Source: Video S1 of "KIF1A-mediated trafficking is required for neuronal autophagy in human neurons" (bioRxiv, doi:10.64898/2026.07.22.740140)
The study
The authors use human neurons differentiated from KOLF2.1J iPSCs (NGN2-induced, cortical-like, glutamatergic) to test what the motor protein KIF1A does in organelle transport and autophagy. They compare wild-type neurons with neurons carrying a KIF1A truncating mutation, C92*.

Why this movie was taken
It is the wild-type (unmutated) example for live imaging of one part of the axon, the region defined as the axon initial segment (AIS), 10-60 µm from the cell body. The neuron is at day 21 in vitro and transfected with mNeon-LAMP1, which labels lysosomes and related LAMP1-positive organelles. Single grey-scale panel, one fluorescence channel (bright = LAMP1 signal), spinning disk confocal, 100x objective, 37°C. Recorded at 5 frames per second for 5 min; played at 30 frames per second, about 6 times faster than real time. No clock, scale bar or direction label is visible in the frames supplied, and the text does not say which end is nearer the cell body or identify the ring-like outline.

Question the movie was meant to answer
How are LAMP1-positive organelles distributed in this region of a wild-type axon, and do they move?

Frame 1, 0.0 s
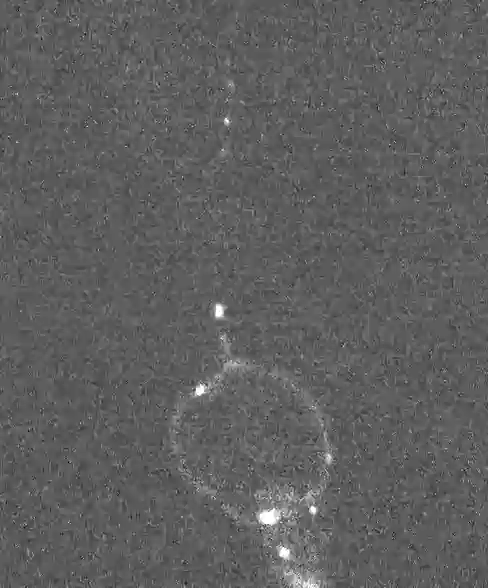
This is the proximal axon of a wild-type human neuron, a gateway where the ankyrin-G and spectrin scaffold of the initial segment helps control which cargoes pass between cell body and axon. In other axons, microtubules point plus-end outward. Kinesins, including KIF1A and kinesin-1, carry LAMP1 organelles away from the soma (in rat hippocampal neurons, losing KIF1A depletes them from axon tips [PMC13734103]), while dynein brings late endosomes and maturing autophagic organelles back. mNeon-LAMP1 marks this whole family, including carriers that are not yet degradative, so the signal alone does not show that an organelle is acidic or active. The movie asks how these organelles are spread here and whether they move, giving the baseline for the KIF1A C92* neurons.

At the start, the axon holds a sparse, uneven population. A few small, dim puncta lie along the thin process, separated by a long stretch with little signal from one bright organelle near the ring. The ring is most probably the cell body: a thin LAMP1-bearing rim of cytoplasm surrounds a large dark nucleus, and a granular patch with brighter organelles leads into a thicker process, probably a dendrite, at the opposite pole. A single frame cannot reveal motility.

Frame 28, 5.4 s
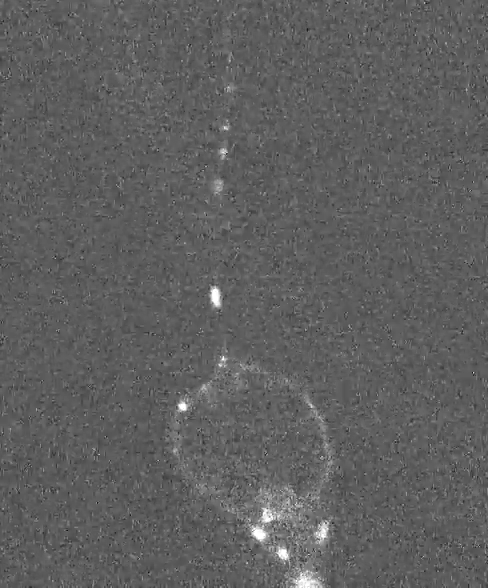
LAMP1 organelles in this proximal axon do move, in bursts. The bright organelle just beyond the ring was really several: within the first second it resolves into a row of three. Two run away from the ring in under 3 s and then linger together farther along, while the third stays behind. That stop-and-go pattern suggests microtubule motors that alternate with tethering, motor release or crowding in the dense proximal-axon cytoskeleton. By the end, a brighter, elongated signal sits at the laggard's position. Just before, an organelle had appeared where the process meets the ring and moved partway out, so it probably joined or overlapped the laggard; fusion cannot be judged. At the far end of the row, one of the lingering pair sets off outward again by 5.4 s.

A bright organelle creeps along the ring's rim away from that junction, and the cluster opposite separates into at least two. Because the ring is probably the cell body, the runs are outward, fitting a kinesin, but nothing here identifies KIF1A.

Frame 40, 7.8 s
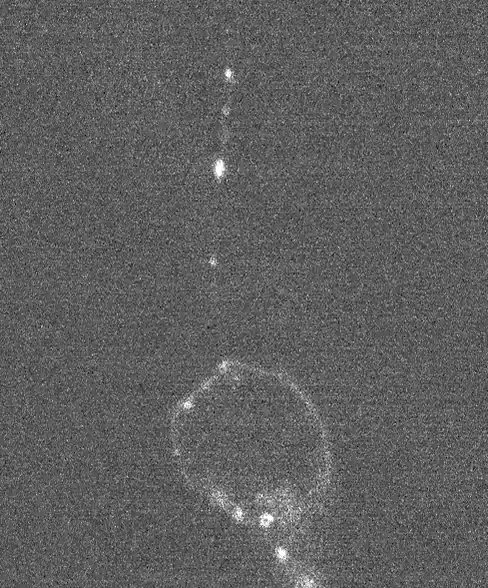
The laggard was paused, not anchored. The bright LAMP1 organelle beyond the ring sets off along the axon and covers most of a ring's width in 2.4 s, quickly at first, slowing midway, then speeding up again. If the ring is a soma about 10 µm wide, that is roughly 3.5 µm/s. This is fast axonal transport, far too directed for diffusion and possible for a kinesin-3, though with no scale bar it cannot name the motor.

The lingering pair parts ways. Its leader runs outward from about 13.5 to 18.5 µm at about 2 µm/s, overtaking a waiting punctum on the way, so a paused organelle need not block the axon. Its partner, dimmer, first drifts back toward the ring, then reverses and moves outward with the bright one close behind. Such reversals suggest that it carries both kinesin and dynein. A small punctum appears behind them by 7.8 s, too far out to have come from the exit within one sampled interval, so it may have been left behind or turned back.

The rim organelle has nearly stalled, while one organelle at the ring's opposite end shifts along the rim and another disappears, perhaps out of focus.

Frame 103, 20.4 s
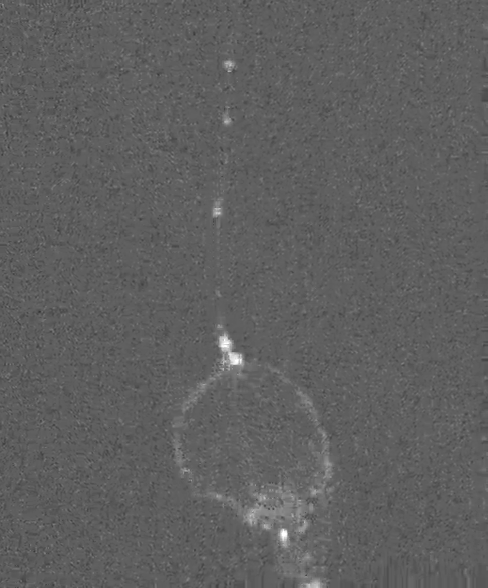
The axon now runs mixed traffic: one fast outward passage, then inward drift, reversal and waiting. The bright LAMP1 organelle races past the outer pair by 10.0 s and is out of view by 12.0 s. At the assumed scale, that is about 4 µm/s. The pair barely shifts as it passes, so paused organelles need not block the axon, perhaps because it offers separate microtubule tracks.

The dimmer partner stays behind about 12 µm out, drifts inward to about 7 µm by 14.4 s, then turns outward and waits near 9.5 µm from 16.2 s, as if dynein and kinesin took turns. The small punctum also moved inward, by 8.4 s. Near the exit, one organelle advances after 10.0 s, waits about 3 µm out, then returns by 16.8 s. The length of waits by dim organelles is less certain here, because compression freezes faint signal from about 11 s.

On the soma rim, the organelle nearer the exit slips about 1 µm toward it and is lost by 11.4 s; another farther round the same flank is lost by 14.0 s. From 16.2 s, LAMP1 organelles gather at the axon's exit; one lies inside the outline at 18.4 s, probably over or under the nucleus, supporting the soma interpretation. By 20.4 s, a bright pair occupies the exit, perhaps waiting for productive motor engagement. Whether these will enter the axon is unresolved.

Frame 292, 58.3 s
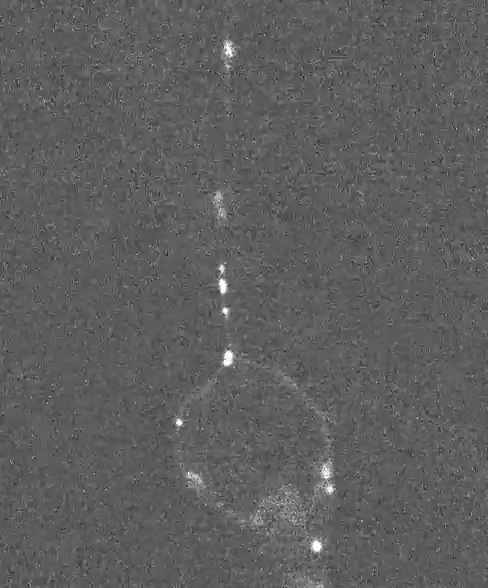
The exit is a waiting area that LAMP1 organelles can leave, not a barrier, and several now travel from it into the initial segment. An organelle waiting about 9.5 µm out first runs on to 20 µm by 25.3 s. Bright signal then leaves the exit from 26.5 s and splits: the leader pauses near 9 µm and reaches about 20 µm by 36.1 s, averaging about 2 µm/s at the assumed scale, while one companion returns to the exit by 31.3 s. Another outbound organelle goes from 12 to 19 µm by 39.7 s. Sustained outward runs fit a kinesin.

The exit refills from 36.7 s: one organelle advances to about 2.5 µm, then falls back, and others arrive along the rim from 38.5 s, so the soma supplies this queue while some members return. Inward traffic also meets it: an organelle comes in to about 15 µm at 49.3 s, waits, slips closer, then reverses outward from 52.9 s. From 53.5 s several carriers leave the inner stretch, one reaching 11 µm by 58.9 s, while a row of three remains just outside the exit at 58.3 s. On this scale the row lies before the region defined as the AIS; in other neurons cargo is already sorted in that pre-axonal zone [PMC4814528], which may explain the pauses.

The granular patch opposite the exit persists, probably perinuclear cytoplasm.

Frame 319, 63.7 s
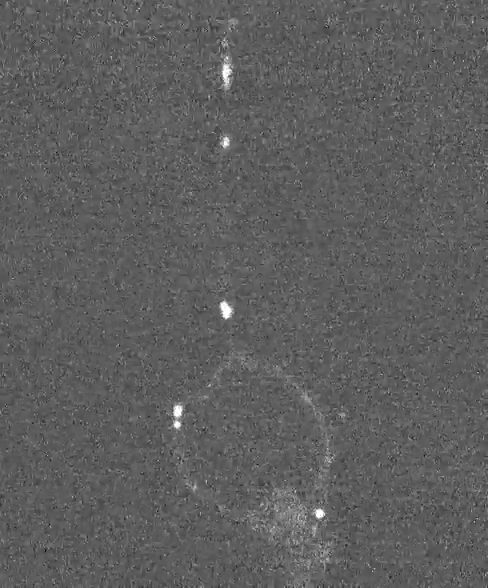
The organelles waiting at the axon's exit now advance in short steps, pausing again almost at once. The bright LAMP1 signal holds the exit until 60.9 s, moves outward by 61.9 s, and by 62.9 s sits where one member of the earlier row has stayed put throughout, about 3 µm out at the assumed scale; a smaller part stays behind and fades at the exit. Their signals overlap; fusion cannot be judged. Stopping at an occupied spot suggests a local obstacle or tether, such as crowded microtubules or actin, rather than random loss of motor grip.

The rest of the row disperses. A small punctum appears between row and exit at 60.1 s. Another member, which had advanced to about 7.5 µm, turns back toward the soma and reaches the same 3 µm spot by 61.3 s at 3-4 µm/s, so this spot stops traffic from both directions. Farther out, organelles advance and one stalls from 61.9 s, leaving a clear gap behind it.

The soma rim shows the same pattern: a second organelle joins the one on one flank by 59.3 s, perhaps after a fast run along the rim, and both then wait. On the other flank, an organelle shifts toward the perinuclear patch.

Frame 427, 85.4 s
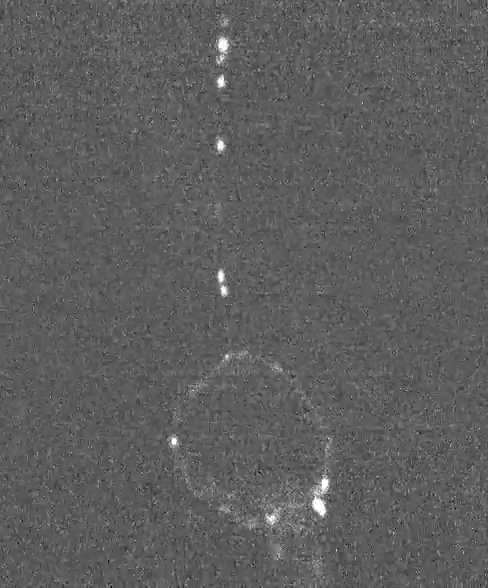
The axon keeps exchanging LAMP1 organelles with the soma while individual organelles stay parked, so pausing does not shut the gateway. The organelle that stalled earlier remains in place throughout, about 14 µm out at the assumed scale and so probably within the AIS. Carriers pass both ways around it. A dim one appears on its soma side at 71.5 s and runs inward from 73.3 s at about 2 µm/s, slowing to join the waiting site about 3-4 µm out by 80.0 s. Another leaves that site at 81.2 s, runs outward at about 3 µm/s, overlaps the parked organelle at 84.2 s and emerges beyond it by 84.8 s. Holding one position for over 20 s while others pass suggests a tether or obstructed track, perhaps actin, or opposing motors in balance.

The group beyond grows to three by 85.4 s, fed by this outbound organelle and by a bright one entering from the distal axon.

The waiting site about 3 µm out stays occupied through 83.0 s, then clears by 85.4 s, with two organelles now 1-2 µm farther along, perhaps its released occupants. Small organelles also step out from the exit, and one falls back.

In the soma, bright organelles gather beside the perinuclear patch from 74.5 s, fitting dynein-driven collection or arrival into focus. The flank pair becomes one spot that creeps that way at about 0.1 µm/s, far slower than axonal runs.

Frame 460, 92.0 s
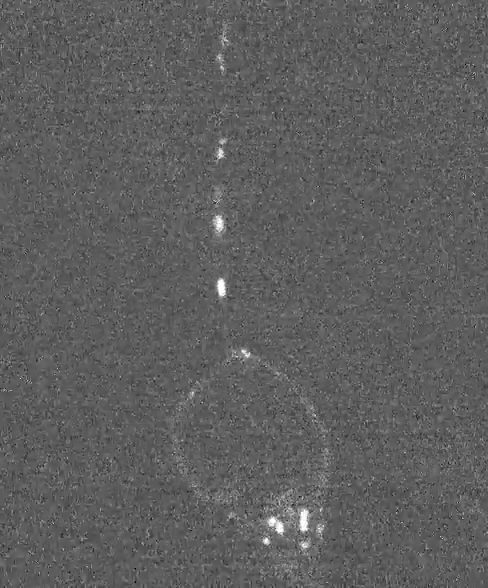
LAMP1 organelles now move both ways through the same stretch of axon, and one passes inward by the parked organelle about 14 µm out. A bright organelle leaves the distal group toward the soma, at first at about 4 µm/s at the assumed scale, then slows just short of the parked one by 88.6 s. Their signals overlap at 89.8 s, then two spots separate and the bright one continues inward at about 2 µm/s. That fits dynein transport slowed at a crowded site, with passing favoured over stable fusion. The parked organelle slips only about 0.5 µm, so its hold is local and yields slightly.

Nearer the soma, the waiting pair splits by 86.6 s: one goes outward and stops about 7.5 µm out while its neighbour retreats to the exit by 87.8 s, so direction is set organelle by organelle. From the exit, a bright organelle then runs out at about 3 µm/s to about 5 µm by 89.6 s and lingers; it may be the same one turned round.

In the soma, the flank organelle flickers from 87.8 s and is lost by about 90 s, more likely by leaving focus than by transport. The perinuclear patch goes from one bright spot at 89.8 s to several by 92.0 s, perhaps by arrival or entry into focus.

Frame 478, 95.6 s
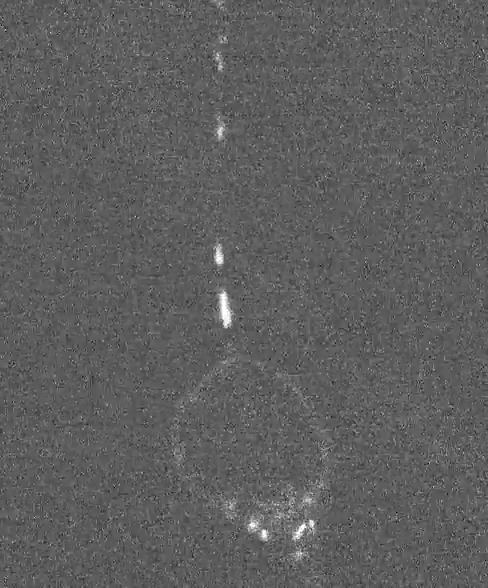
The axon's inner stretch now carries mainly soma-directed traffic, but it stops at the cell's edge. The bright LAMP1 organelle nearest the soma probably covers the last 4 µm to the exit by 93.2 s, at about 3 µm/s on the assumed scale, while the next follows in spurts. A third leaves the region of the parked organelle by 93.8 s, at first near 4 µm/s, then slowing. Such fast inward runs fit dynein.

Arrival does not mean entry. The exit signal, now overlapping the organelle already waiting there, moves back outward by 94.4 s and meets the second inbound organelle by 95.0 s. Together they form an elongated signal about 3 µm out, the earlier waiting site, while the exit empties. That site therefore probably holds traffic from both directions, favouring a local obstacle or tether; fusion cannot be judged.

The parked organelle slips about 1 µm outward as the third one departs, so its tether is loosening or elastic. In the soma, one organelle probably runs from the perinuclear patch to the flank by 93.2 s, pauses and dims, so that pool also releases organelles.

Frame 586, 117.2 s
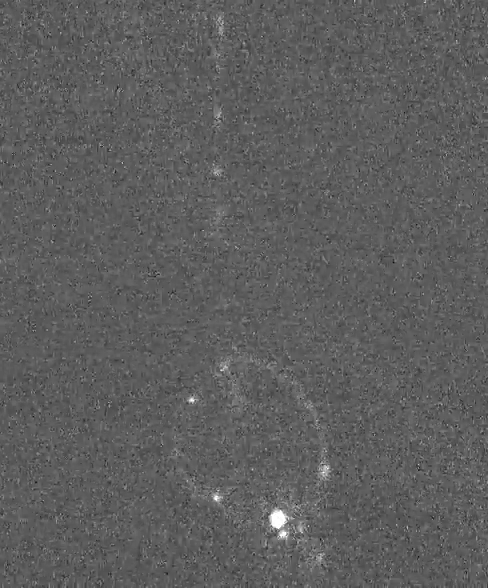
The elongated LAMP1 carrier formed near the exit now shuttles back and forth instead of simply waiting. It runs outward from about 2.5 to 6 µm by 96.8 s, overlapping the compact organelle ahead and leaving a fading spot behind. It returns to about 2 µm by 101.0 s, goes out again to 6.6 µm by 105.2 s, and comes back to 2.8 µm by 107.0 s, each leg at 1.5-2 µm/s on the assumed scale. Repeated reversal of one carrier fits kinesin and dynein on the same cargo, with neither winning. The compact and elongated spots separate after each meeting, favouring brief contact over stable fusion. At 108.2 s the carrier thins into a streak reaching the exit and is gone by 108.8 s, so it probably entered the soma or broke up on the way. A dimmer row occupies this stretch around 113.6 s and clears by 117.2 s, leaving a spot on the soma rim at the exit.

The long-parked organelle leaves its site by 99.2 s, moving inward to about 9.5 µm and dimming, so its tether was reversible.

In the soma, one flank organelle fades as a brighter one appears about 5 µm nearer the exit by 113.0 s: a fast run along the rim or another organelle entering focus. A much brighter signal, over 1 µm wide, appears in the perinuclear patch by 117.2 s: perhaps clustered lysosomes, or a large one entering focus.

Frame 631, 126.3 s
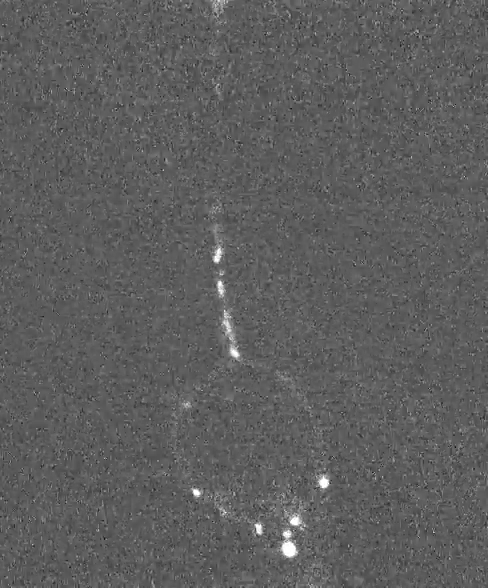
A LAMP1 organelle crosses the whole visible axon outward, and the inner axon then refills behind it. From about 2.5 µm beyond the exit at 119.0 s, it passes 6 µm at 120.2 s and 14 µm at 123.2 s and nears the end of the visible axon by 125.7 s, averaging about 3 µm/s on the assumed scale with almost no pause. Such a sustained run fits a kinesin and shows that the inner waiting stretch and the initial segment can be crossed without stopping. The bright organelle at the exit stays behind throughout, so departure is decided one organelle at a time.

A second organelle follows from about 4 µm at 122.6 s, but stalls near 8.5 µm by 124.4 s and drifts back. By 126.3 s a chain fills roughly 6-7 µm from the exit, while most of the axon beyond has lost its bright spots. Outbound supply held up by slow entry, returning organelles, or both could build this queue.

In the soma, the large perinuclear body shifts about 2 µm away from the nucleus, mostly in two steps, and stays compact, so it behaves as one large lysosome or a tightly bound cluster. A smaller organelle probably leaves that patch for the nearby flank by 121.8 s. The opposite flank's organelle near the patch shifts about 1 µm by 118.6 s, then stays parked.

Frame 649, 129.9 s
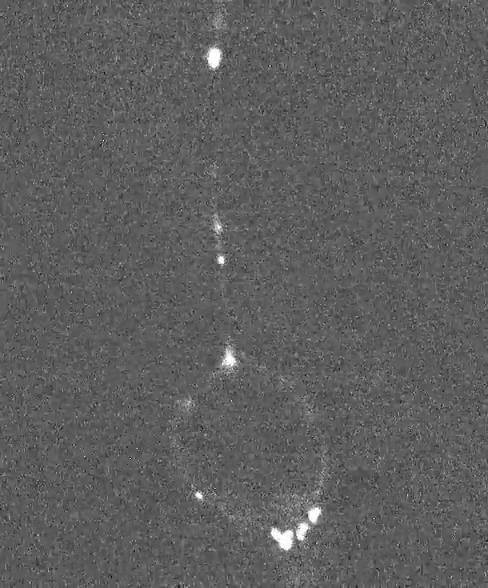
A large LAMP1 organelle now travels in from the distal axon, adding soma-directed cargo of a different size class. It is more than 1 µm across and moves inward at about 1.5 µm/s at the assumed scale, slowing to about 0.5 µm/s after 128.7 s, roughly 20 µm from the exit. The steady inward run fits dynein. Its size suggests a mature lysosome, an autolysosome or a tight cluster, but LAMP1 alone cannot tell. Crowding in the AIS or drag on a bulky cargo could slow it.

The inner queue splits. Outer members overlap at 127.5 s, separate, and reach about 7-9 µm out, while the innermost signal draws back to the exit and the axon between them clears. The exit signal broadens onto the rim by 129.9 s, perhaps as organelles return to the soma.

In the soma, the flank organelle runs about 2 µm toward the perinuclear patch by 126.9 s, at over 3 µm/s, then stops. By 129.9 s the patch's organelles are packed closer, as dynein-driven clustering would predict, though they remain lobed rather than visibly fused.

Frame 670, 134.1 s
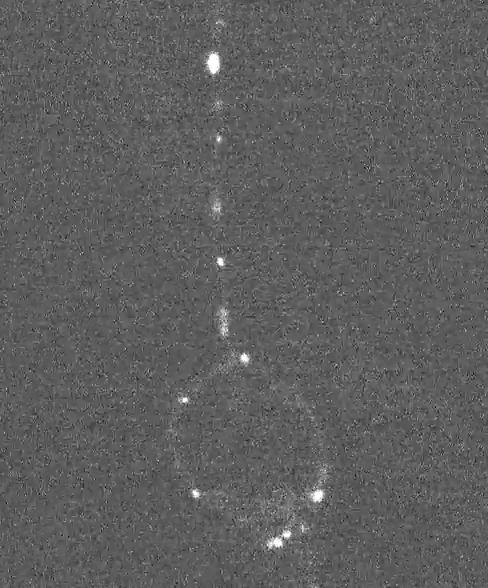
The exit sorts its mixed LAMP1 load: at 132.7 s the signal there splits, with an elongated carrier entering the axon while a compact organelle stays on the soma rim. The carrier, about 2 µm long at the assumed scale, clears the exit by 134.1 s at roughly 1 µm/s. It may be a tubule pulled by kinesin or several organelles in a row.

About 6 µm out, one organelle stays parked while another runs inward, meets it by 131.3 s, then probably backs outward at about 2 µm/s, consistent with opposing motors on one organelle.

The large organelle has stalled about 19 µm out. Small puncta appear on its soma side from 131.9 s and at least one probably runs inward at about 2 µm/s; passing or budding are both possible.

In the soma, the perinuclear cluster loosens, then loses most of its signal by 132.7 s, through dispersal or leaving focus. The earlier tightening was therefore temporary. Two organelles beside it overlap on the flank by 134.1 s.

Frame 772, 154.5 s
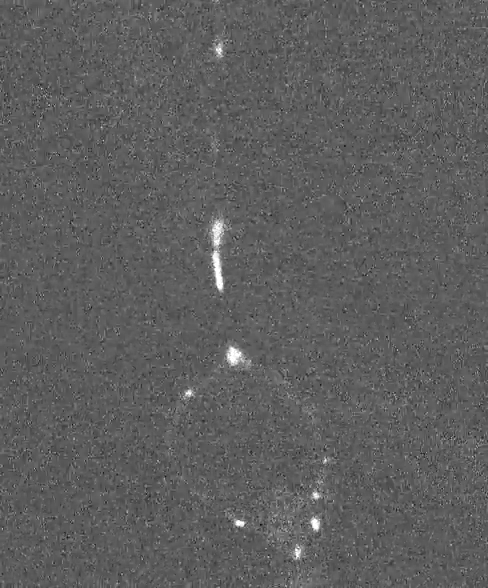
The large LAMP1 organelle resumes its soma-directed trip in bursts and meets an outbound carrier. It waits near 19 µm, moves to about 15.5 µm between 140.1 and 143.7 s (about 1 µm/s at the assumed scale), halts for 6 s, then steps in again from 150.3 s. After 153.3 s it runs from 11.6 to 8.4 µm by 154.5 s, at nearly 3 µm/s. Its stalls were therefore reversible, fitting dynein working against drag or crowding in the AIS.

The bright rod now on its soma side, nearly 3 µm long, is a separate carrier. From 151.5 s a streak stretches out from the exit along the axon, and by 153.9 s it stands free as the rod, 4-7 µm out, while the large body is still behind it at about 9.5 µm. The streak may be a tubule drawn out by kinesin or a file of small organelles, including a spot already near 5 µm.

Before this, the inner queue clears inward: one organelle runs from 9.5 to 3.5 µm by 144.3 s at about 2 µm/s, and the earlier elongated carrier falls back to the exit by 141.3 s, so its entry was not a sustained departure. The exit stays occupied. Another organelle now sits about 20 µm out.

In the soma, perinuclear organelles overlap briefly at 140.9 s, then separate, while the exit-side flank organelle barely moves.

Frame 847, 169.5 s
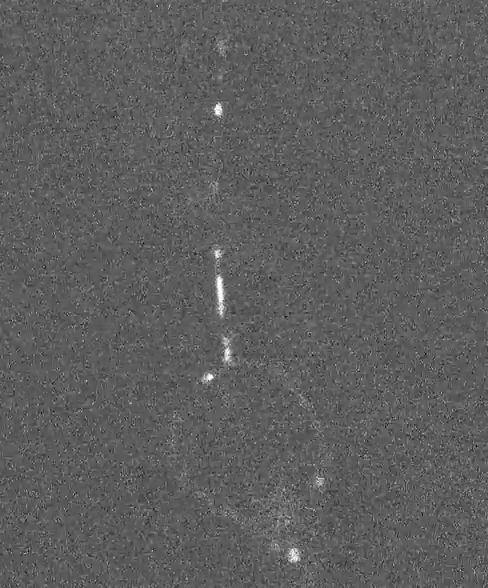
Two large LAMP1 carriers meet in the inner axon and separate again. The inbound body overlaps the rod at 155.1 s, emerges on its soma side by 156.3 s with a faint thread between them, and moves on at about 1 µm/s to merge with the exit signal by 158.7 s. It therefore probably passed the rod and reached the soma's edge, though material could have been exchanged. The rod stays behind, then lies about 2 µm farther out by 159.3 s. There it looks beaded, favouring a tight chain of organelles over a smooth tubule; small puncta join and leave its inner end, and it waits until 167.1 s. It then runs inward, about 3 µm nearer the soma by 169.5 s, as dynein would drive it.

An organelle arriving from 20 µm runs inward at about 2 µm/s and probably joins the line by about 160.5 s. Another, waiting just beyond the rod, leaves at 167.7 s in the opposite direction, covering 10.5 to 16 µm by 169.5 s at about 3 µm/s. Neighbours in one queue can thus depart both ways at once.

In the soma, the organelle flanking the exit creeps about 2 µm toward it at 0.2 µm/s, then stops just short. A second organelle on that flank parks, then is gone by 167.1 s.

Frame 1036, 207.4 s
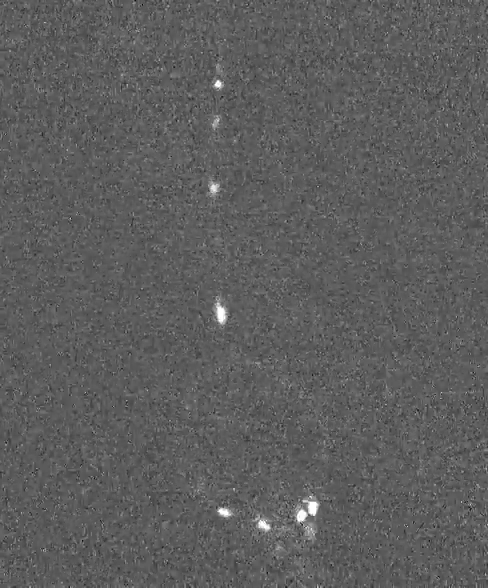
The proximal axon switches from holding a queue to passing large LAMP1 cargo to the soma. The rod draws back into the exit by 173.7 s, leaving diffuse signal there. A large organelle enters view at 178.0 s, pauses near 19 µm, runs inward at about 2.5 µm/s to 8 µm, slows, then reaches the exit by 191.8 s and fades at the soma's edge: about 22 µm in 14 s on the assumed scale. Bright carriers follow from 196.0 s and wait 14-20 µm out, probably in the AIS. One leaves at 203.8 s and reaches 3 µm by 207.4 s at up to 3.5 µm/s; a second follows more slowly and is about 11 µm out. Inward runs with shared pauses fit dynein meeting crowding or tethers.

Outward traffic continues beside them: one organelle departs beyond 20 µm by 170.7 s and another moves from about 15.5 to 18 µm at 205-207.4 s, opposite to its neighbours. A dim punctum about 3.5 µm out stays parked from about 177 s while the large organelle passes, so holding there does not block the axon. The flank organelles by the exit crept toward it, then disappeared.

In the soma, three organelles line one flank at 182.2 s, then scatter or leave focus. Four bright ones sit around the perinuclear patch by 207.4 s, through dynein-driven collection or entry into focus.

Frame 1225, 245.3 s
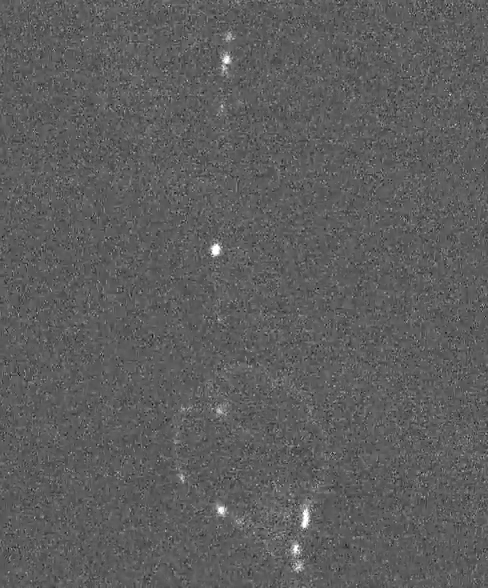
Two LAMP1 carriers are delivered to the soma in succession. The first pauses about 3 µm out until 208.6 s, then runs through the exit and lies just inside the soma outline by 210.4 s. The second follows from 11 µm, passes the parked punctum at 3.5 µm by 213.4 s, waits near 2 µm, then creeps in and reaches the exit at 219.4 s. By 221.2 s the rim there carries smaller spots, and from 226.5 s a dimmer organelle sits on the flank, perhaps cargo moving on. Another, inside the outline from 232.7 s, creeps about 0.1 µm/s, probably over or under the nucleus.

The axon also resupplies outward. One organelle goes from 6 µm at 215.2 s, with a pause near 9 µm, to park at about 18 µm from 231.5 s and later 20 µm. Faster ones cross at 3-4 µm/s, including one from about 7 µm at 240.5 s to 17 µm by 244.1 s. An organelle waiting at the exit at 240.5 s then enters the axon and reaches 7 µm by 245.3 s at nearly 2 µm/s. These runs fit kinesin, with pauses that vary between organelles.

In the soma, flank organelles draw into the perinuclear patch by 213.6 s, fitting dynein collection. The cluster then thins, and a rod, two compact organelles and a flank organelle are present by 245.3 s, so this pool also turns over, though focus may contribute.

